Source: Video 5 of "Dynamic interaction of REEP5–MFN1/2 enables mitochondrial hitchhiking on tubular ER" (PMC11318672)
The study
The authors examine contacts between the endoplasmic reticulum (ER) and mitochondria in cultured mammalian cells, focusing on the ER tubule-shaping protein REEP5 and the mitochondrial proteins mitofusin 1 and 2 (MFN1/2).

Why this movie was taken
To test what the cytosolic C-terminal tail of REEP5 does when placed on another organelle, the lysosome. Two live human U2OS cells are shown, both expressing HaloTag-MFN2 (red, mitochondria). Top row: normal LAMP1, a lysosomal membrane protein (green). Bottom row: a chimera in which the cytoplasmic part of LAMP1 is replaced by three copies of the REEP5 C-terminus (green). The green tag is called mEmerald in the video caption but mGFP in the figure legend. Columns: merge, green only, red only. White arrowheads were added by the authors to point out events. Laser-scanning confocal, one frame every 2 s; the printed clock runs from 0 to 50 s (the caption says 48 s). Scale bars 5 µm.

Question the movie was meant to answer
How do the green and red structures move relative to each other over time, and does this differ between the two cells?

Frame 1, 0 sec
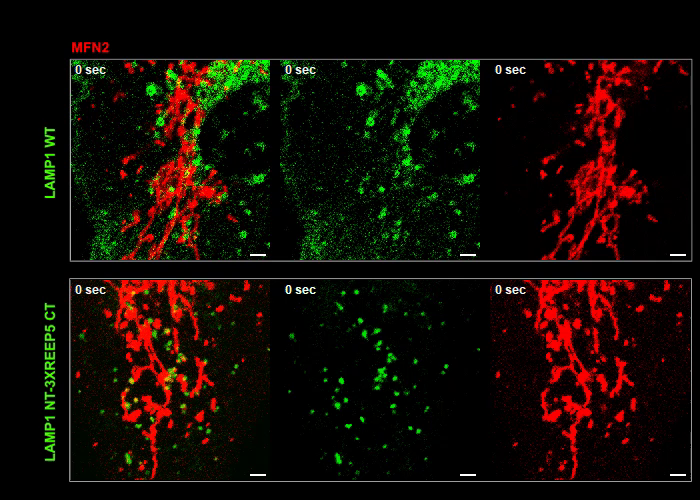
Each cell carries two organelle populations that normally travel largely independently. Lysosomes are hauled along microtubules by kinesin and dynein, pausing and reversing, while mitochondria form tubules that move more slowly, divide and fuse. MFN2 sits in the outer mitochondrial membrane, where it drives fusion and has been implicated in ER contacts. REEP5 normally shapes ER tubules; here its cytosolic tail is displayed on lysosomes in place of LAMP1's short cytoplasmic tail. If that tail alone can bind mitochondria, perhaps through MFN2, lysosomes carrying it should stay attached and move with them.

In the wild-type cell, LAMP1 marks scattered lysosomes, some apparently ring-like as expected for a limiting-membrane protein, with a dense accumulation beside the dark nucleus that is probably clustered lysosomes or LAMP1 still in the secretory pathway. Mitochondria form a tubular bundle alongside the nucleus, with short fragments around it; many lysosomes lie clear of them. In the chimera cell, compact puncta lie among branched tubules and rounded mitochondria, and several overlap MFN2, though others sit free.

This overlap is suggestive only: crowding could produce it, and confocal resolution cannot show a nanometre-scale contact. Shared movement over the coming seconds is the stronger test.

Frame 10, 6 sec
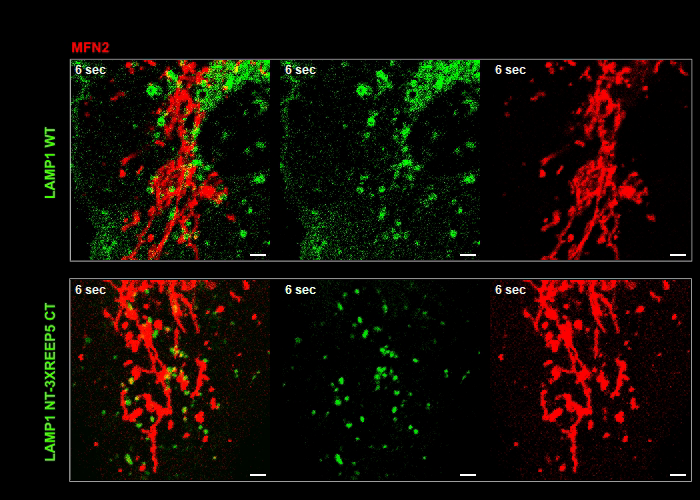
Both cells mostly show short, local organelle movements, so six seconds gives only a first hint about tethering. In the chimera cell, a thin mitochondrial tubule lengthens by about 2 µm toward the branch junction, with REEP5-tail puncta beside its advancing tip. A tethered lysosome could be carried by, or help pull, such a tubule, but both could also be following the same microtubule. Just above it, a swollen mitochondrion puts out a slanting branch that grows several micrometres between 2 and 6 s. No lysosome sits at that branch's tip; a REEP5-tail lysosome overlaps the swelling behind it and stays there. Mitochondrial membrane therefore extends here without a lysosome leading it, probably pulled by its own motors. Some puncta away from mitochondria also change position, so the tail does not hold every lysosome to a mitochondrion.

In the wild-type cell, a mitochondrial fragment outside the main bundle lengthens by about a micrometre in the first two seconds and shortens again by 4 s, with no obvious LAMP1 lysosome at its tip. A short spike at the bundle's edge, present from the start, is drawing back by 6 s. Most larger LAMP1 lysosomes stay near their starting positions, so staying close to a mitochondrion is not by itself evidence of attachment.

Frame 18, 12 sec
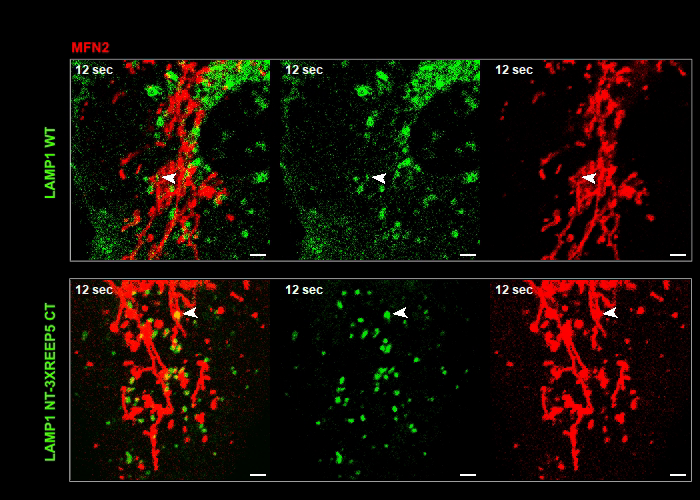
In the chimera cell, one REEP5-tail lysosome begins to travel along mitochondrial membrane. It has overlapped the swollen upper mitochondrion since the start, grows somewhat brighter between 8 and 10 s, and moves nearly 2 µm along it by 12 s, overlapping MFN2 throughout. A link to the mitochondrion would keep it there, but a lysosome sliding along the tubule would look much the same; the brightening could simply be the lysosome coming into focus. Below it the mitochondrion looks forked. One arm now meets the tubule beneath, closing the earlier gap through fusion or overlap. The other is the slanting branch, which reaches its greatest length at 10–12 s with no lysosome at its end. REEP5-tail lysosomes stay close to the lower tubule's tip, which has drawn back slightly.

In the wild-type cell, a small group of LAMP1 lysosomes at the edge of the mitochondrial bundle separates into distinct puncta by 8 s. One moves outward, covering over a micrometre from 8 to 12 s, while the short mitochondrial spike beside it has withdrawn. Another, newly marked at 12 s, remains against the bundle. So far the outgoing lysosome leaves without visible mitochondrial membrane following, as expected for an untethered lysosome on its own motor.

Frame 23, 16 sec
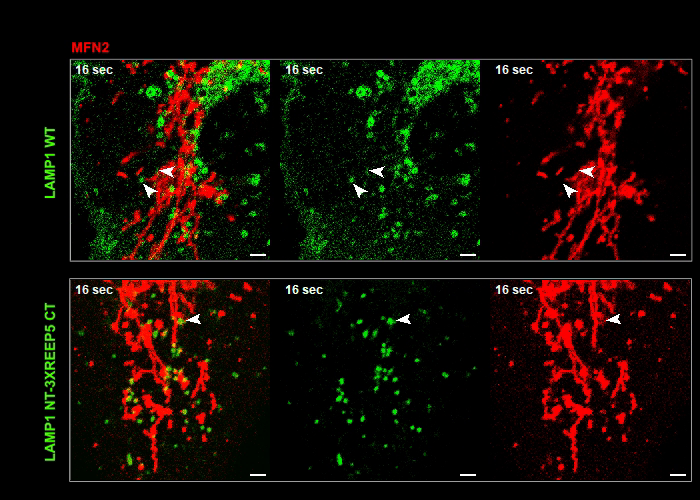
In the wild-type cell, mitochondrial membrane now starts to follow a departing LAMP1 lysosome. The authors mark two lysosomes that have separated from one group. The outer one continues about a micrometre further outward by 16 s, and a pointed mitochondrial tip emerges from the bundle just behind it, within about a micrometre. A motor on the lysosome could be pulling membrane through a contact, or the two could be following one microtubule; thin tubules are also known to be drawn from mitochondria by the motor KIF5B (PMC7478960). The inner lysosome instead shifts a little over a micrometre along the bundle's edge, while the mitochondria beside it keep their outline, as expected without a firm link.

In the chimera cell, the marked REEP5-tail lysosome keeps its mitochondrial overlap as it moves over 2 µm further down and outward. Meanwhile the slanting branch pulls back by about 4 µm, so lysosome and branch tip move in opposite directions. By 16 s only a small MFN2-positive bump is left on a straight main tubule, and the lysosome sits on it. They have met at this point, but the branch's movement was not driven by the lysosome, so sliding along the mitochondrion remains possible. Attachment can be judged only if bump and lysosome now move together.

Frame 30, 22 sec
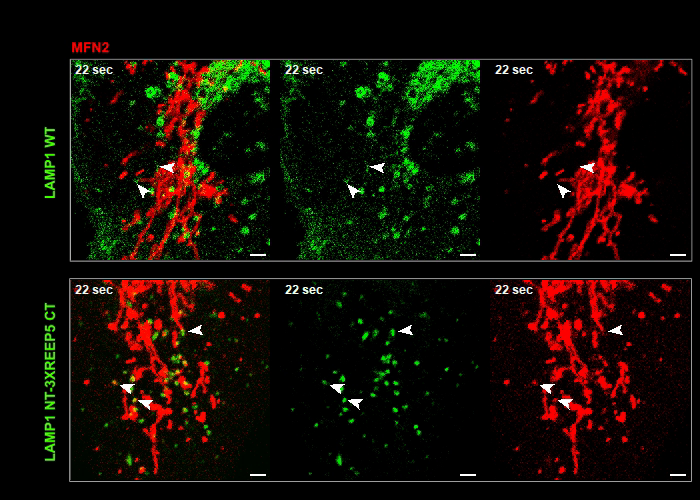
In the chimera cell, mitochondrial membrane now extends together with the lysosome. The marked REEP5-tail lysosome moves about 3.5 µm further down and outward in six seconds, and the small MFN2-positive bump beneath it lengthens by about 3 µm into a slanting branch whose tip stays at the lysosome to 22 s. This strengthens the case for a mechanical link. However, the branch follows nearly the same line as the one that grew earlier with no lysosome at its tip, so a mitochondrial motor on that track could be carrying the lysosome as readily as the reverse. The lower part of the parent tubule again looks cut off, which could be fission, simple separation or a stretch leaving the focal plane.

A second pair, marked from 20 s at the far side of the network, behaves similarly: a lysosome and a small MFN2-positive spot shift outward together by about 2.5 µm, while the neighbouring marked pair stays nearly still. Attachment is not universal, since lysosomes near the tubule's former tip drift from it toward the junction.

In the wild-type cell, the outer LAMP1 lysosome edges nearly 2 µm further out, and the thin mitochondrial tubule lengthens by about the same amount, its tip staying within a micrometre of the lysosome. Shared extension therefore occurs without the REEP5 tail too. The inner lysosome creeps on along the bundle's edge, which does not move with it.

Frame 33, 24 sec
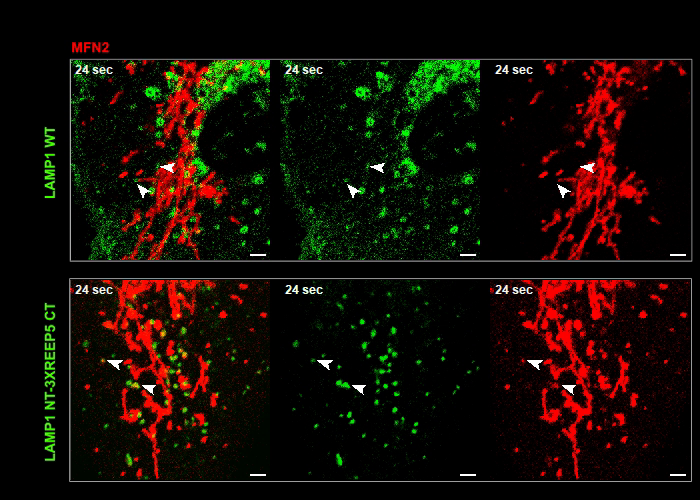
In the chimera cell, a small lysosome-mitochondrion pair makes a fast run, as expected if a microtubule motor carries both organelles as one cargo. The outer REEP5-tail lysosome travels nearly 8 µm outward and toward the dense mitochondrial mass in two seconds, and a distinct MFN2-positive spot still coincides with it. The neighbouring marked pair appears to move 4–5 µm the same way and ends beside another lysosome, but several similar puncta lie close by, so its identity is uncertain. Shared displacement as large as the outer pair's is hard to explain by crowding, although with one image per 2 s the matching is probable rather than certain.

On the upper tubule, lysosome and mitochondrion now part. The slanting branch is gone and the tubule ends about 4 µm higher up, while the lysosome stays within a micrometre of its previous place and the authors' arrowhead is removed. A weak MFN2-positive spot remains under the lysosome, so the branch may have recoiled and left a small piece behind, divided, or partly left the focal plane. The link to the main tubule was at most transient.

In the wild-type cell, the outer LAMP1 lysosome and the tip of the thin tubule behind it barely move, still about a micrometre apart at most, while the inner lysosome shifts slightly along the bundle.

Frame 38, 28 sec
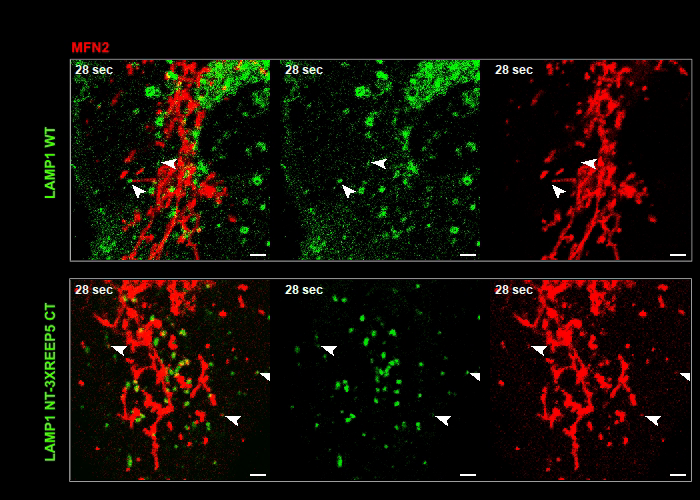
In the chimera cell, the outer lysosome-mitochondrion pair keeps travelling as a unit but slows, probably as its motors pause or change. The REEP5-tail lysosome and its small MFN2-positive spot go almost 3 µm further toward the dense mitochondrial mass, then about 2.5 µm as they bend back inward, still overlapping though fading. Staying together through a change of speed and direction is better evidence for attachment than one straight run. The pair that had run beside it barely moves and is no longer marked at 28 s.

Another faint pair, on the opposite side of the network, shifts about 2 µm away from the dense mass from 26 to 28 s. A third, near the cell's edge on that side and marked only now, has stayed almost still since 24 s. Larger branched mitochondria hold their places, so shared transport is clearest for small fragments, which probably offer less drag.

In the wild-type cell, the outer LAMP1 lysosome steps nearly 2 µm further from the bundle, and the thin tubule grows by about the same distance behind it, so its tip still trails by less than a micrometre. Lysosome and tubule are advancing together, either through a contact or along one microtubule. The inner lysosome's small step along the bundle again leaves the mitochondria in place.

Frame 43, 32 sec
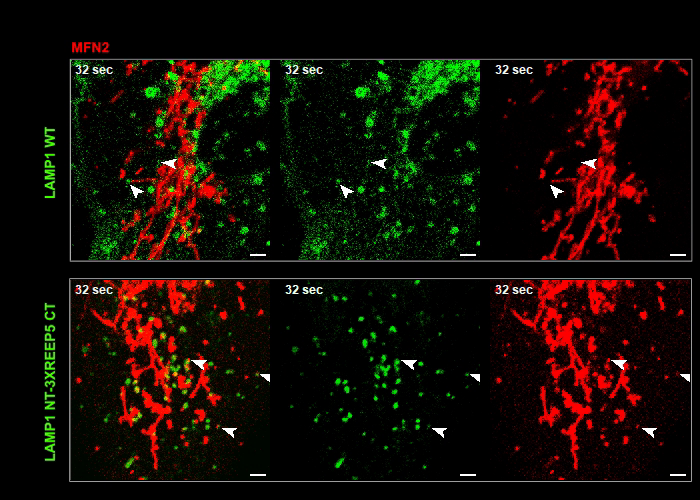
In the chimera cell, motion along the tracks now includes a reversal. The pair near the cell's edge, first marked at 28 s, moves about 2 µm back inward by 30 s, then retraces most of that distance by 32 s. Its lysosome and weak MFN2-positive spot still coincide, as expected if opposing motors pull on one linked cargo. That spot is only a little stronger than the faint MFN2-channel signal on many isolated REEP5-tail lysosomes, though, so channel crosstalk could contribute. The pair first marked at 26 s is firmer, because its mitochondrial spot is bright: it moves about 4 µm away from the dense mitochondrial mass by 32 s, with a faint lysosome beside it. The pair that ran outward earlier has lost its marker and rests where it stopped at 28 s. Pairs therefore move in different directions or rest, which argues against whole-cell drift.

A lysosome at the edge of the central cluster is newly marked beside a small mitochondrion but has not yet moved clear of its neighbours.

In the wild-type cell, the outer LAMP1 lysosome shifts only about half a micrometre, and the thin tubule's tip stays within a micrometre behind it, so this lysosome and mitochondrion have now kept company for some 16 s without the REEP5 tail. The inner lysosome rests against the bundle's edge.

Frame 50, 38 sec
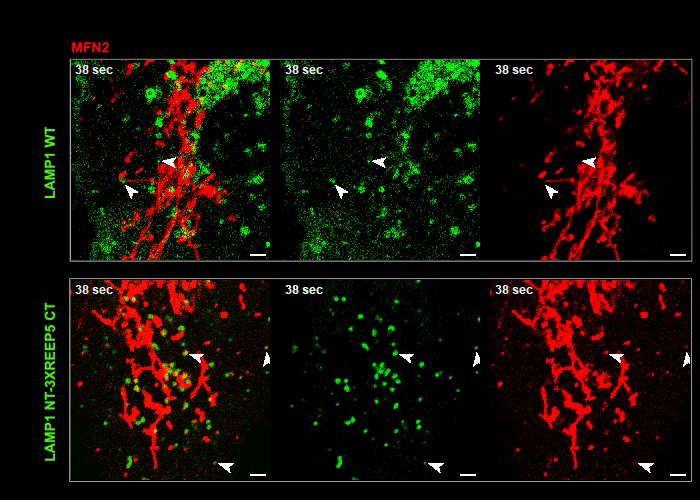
In the chimera cell, organelles keep moving in bursts in different directions, as expected if motors act separately on each. The REEP5-tail lysosome near the cell's edge runs nearly 9 µm toward the dense mitochondrial mass from 32 to 36 s, then stops; its MFN2-positive partner is weak, so shared transport there is uncertain. The central lysosome and its small mitochondrion make a clearer case. They shift about 2 µm together by 34 s, clear of neighbouring mitochondria, then pause and creep about a micrometre by 38 s, still coinciding.

The pair that was heading away from the dense mass goes about a micrometre further by 34 s and then stays put. At 38 s the authors mark a different lysosome, about 10 µm beyond it, which had rested there for many seconds and moves only about a micrometre. The MFN2-channel signal on this second lysosome is no stronger than on many isolated ones, so a mitochondrial partner is doubtful. Linked and apparently free REEP5-tail lysosomes therefore coexist.

In the wild-type cell, the outer LAMP1 lysosome moves about 1.5 µm further outward and the thin tubule's tip extends by the same amount just behind it. This steady pairing is as close as several in the chimera cell, so shared movement alone does not require the REEP5 tail.

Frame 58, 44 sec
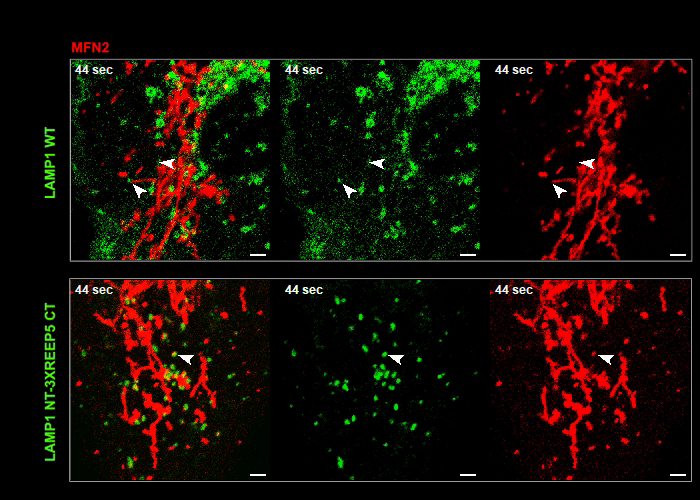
In the chimera cell, the central lysosome-mitochondrion pair keeps together through a change of direction, probably as opposing motors pull on one linked cargo. The REEP5-tail lysosome and its small MFN2-positive mitochondrion move about 3 µm toward the dense mitochondrial mass by 42 s, then turn and go about 3 µm toward the central lysosome cluster in two seconds, still coinciding.

The second lysosome, marked since 38 s, runs almost 9 µm in two steps back toward the network by 42 s and arrives at the resting pair, whose small mitochondrion has not moved since 34 s. At 44 s lysosome and mitochondrion coincide. This looks like an encounter between a travelling lysosome and a waiting mitochondrion rather than the return of a linked pair, since the lysosome carried no clear MFN2-positive spot on the way. A REEP5-tail lysosome could be captured like this, but a chance stop would look the same. The large branched mitochondria mostly hold their places.

In the wild-type cell, the outer LAMP1 lysosome and the thin tubule's tip edge outward until 42 s, then reverse together, both moving nearly 3 µm back toward the bundle by 44 s. Moving out and back in step is what a contact would produce, although a shared microtubule with one set of motors is also possible. The inner lysosome stays by the bundle's edge.

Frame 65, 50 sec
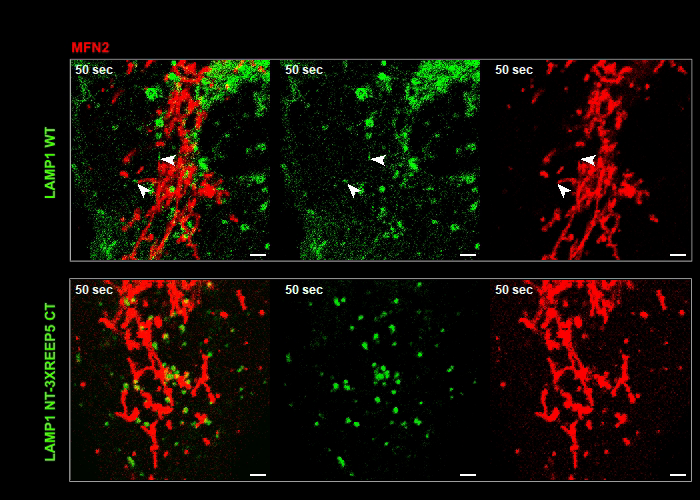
In the chimera cell, the central lysosome-mitochondrion pair reverses once more and makes its fastest run, probably as one set of motors takes over the linked cargo. The REEP5-tail lysosome and its small MFN2-positive partner move about 5 µm toward the dense mitochondrial mass by 46 s, then roughly 4–5 µm further by 48 s. The dimming lysosome still overlaps its partner, which ends close to a larger mitochondrion's tip. Fusion there is not resolved, and the pair is unmarked at 50 s. Large branched mitochondria barely move.

In the wild-type cell, the outer LAMP1 lysosome and the thin tubule's tip retreat about 1.5 µm further toward the bundle by 46 s, then pause together, still less than a micrometre apart. The inner lysosome has crept some 6 µm along the bundle's edge since 12 s without taking mitochondrial membrane with it, and is the clearer example of independent movement.

Overall, REEP5 tails plausibly link lysosomes to small mitochondria for shared transport, and the central and first outer pairs show it best. The control is not clean, because one of its two marked lysosomes also moves out and back with a mitochondrial tubule. Only one cell per condition is shown, and MFN2 here marks mitochondria without proving it is the binding partner.

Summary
Microtubule motors carry lysosomes and mitochondria, and a physical link between the two would make them share each other's motion. In the wild-type cell, two LAMP1 lysosomes separate from one group by 12–14 s. The inner one creeps about 6 µm along the mitochondrial bundle, which stays in place. The outer one moves outward, and from 14 s a thin mitochondrial tubule extends just behind it, about 7 µm by 42 s; both then retreat together to 46 s and pause.

In the chimera cell, a slanting mitochondrial branch grows and shrinks with no lysosome at its tip (2–16 s), then grows again with a REEP5-tail lysosome at its tip (16–22 s). At 24 s the branch recoils and the lysosome stays. A small outer pair makes a fast shared run and turns (20–28 s). A central pair moves, turns back and reverses again from 32 to 48 s, probably under opposing motors. Large branched mitochondria mostly hold their places, and some lysosomes remain free.

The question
The movie answers partly. In the chimera cell, REEP5-tail lysosomes and small MFN2-positive mitochondria move together through changes in speed and direction, best seen at 20–28 and 32–48 s. This fits tethering by the REEP5 tail, and a companion movie faintly shows the free tail collecting along MFN2-labelled mitochondria. The wild-type cell does not give a clean contrast: one marked lysosome moves without mitochondria, but the other moves out and back with a tubule tip for over 30 s. That is not surprising, since contacts between mitochondria and ordinary lysosomes last over a minute on average in human neurons (PMC7985376). The difference is therefore in how many pairs travel and how fast, and small detached pairs making long runs are marked only in the chimera cell. The authors chose the examples in one cell per condition, some pairs are faint at 2 s sampling, and static overlap does not separate the cells reliably. MFN2 dependence is not tested.

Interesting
1. Chimera lysosomes clear of visible mitochondria often carry a weak MFN2-channel signal, whereas isolated wild-type lysosomes carry almost none. Crosstalk at different display settings could cause it, or small mitochondrial remnants inside lysosomes, where ligand-bound HaloTag resists degradation (PMC9385206). The signal is clear, its cause is not, and it makes the faintest "pairs" doubtful. Single-label controls, matrix and membrane-potential markers, and correlative electron microscopy would distinguish these.

2. The wild-type lysosome leads a thin mitochondrial tubule out and back, staying within about a micrometre of its tip. Lysosome motors may pull membrane through a natural contact, or KIF5B may extend the tubule (PMC7478960) along a shared microtubule. The joint movement is clear; the mechanism is uncertain. Lysosome-specific motor inhibition, with a RAB7 mutant that prolongs contacts, would test this.

3. The chimera's slanting branch grows along nearly the same line with and without a lysosome at its tip, then disappears between 22 and 24 s, leaving a weak MFN2-positive spot with the lysosome. The lysosome may have been a passenger, and its pull may have helped cut off a piece; focus change is also possible, so confidence is low. Faster volumetric imaging with labelled DRP1 and microtubules, with and without nocodazole, could tell.

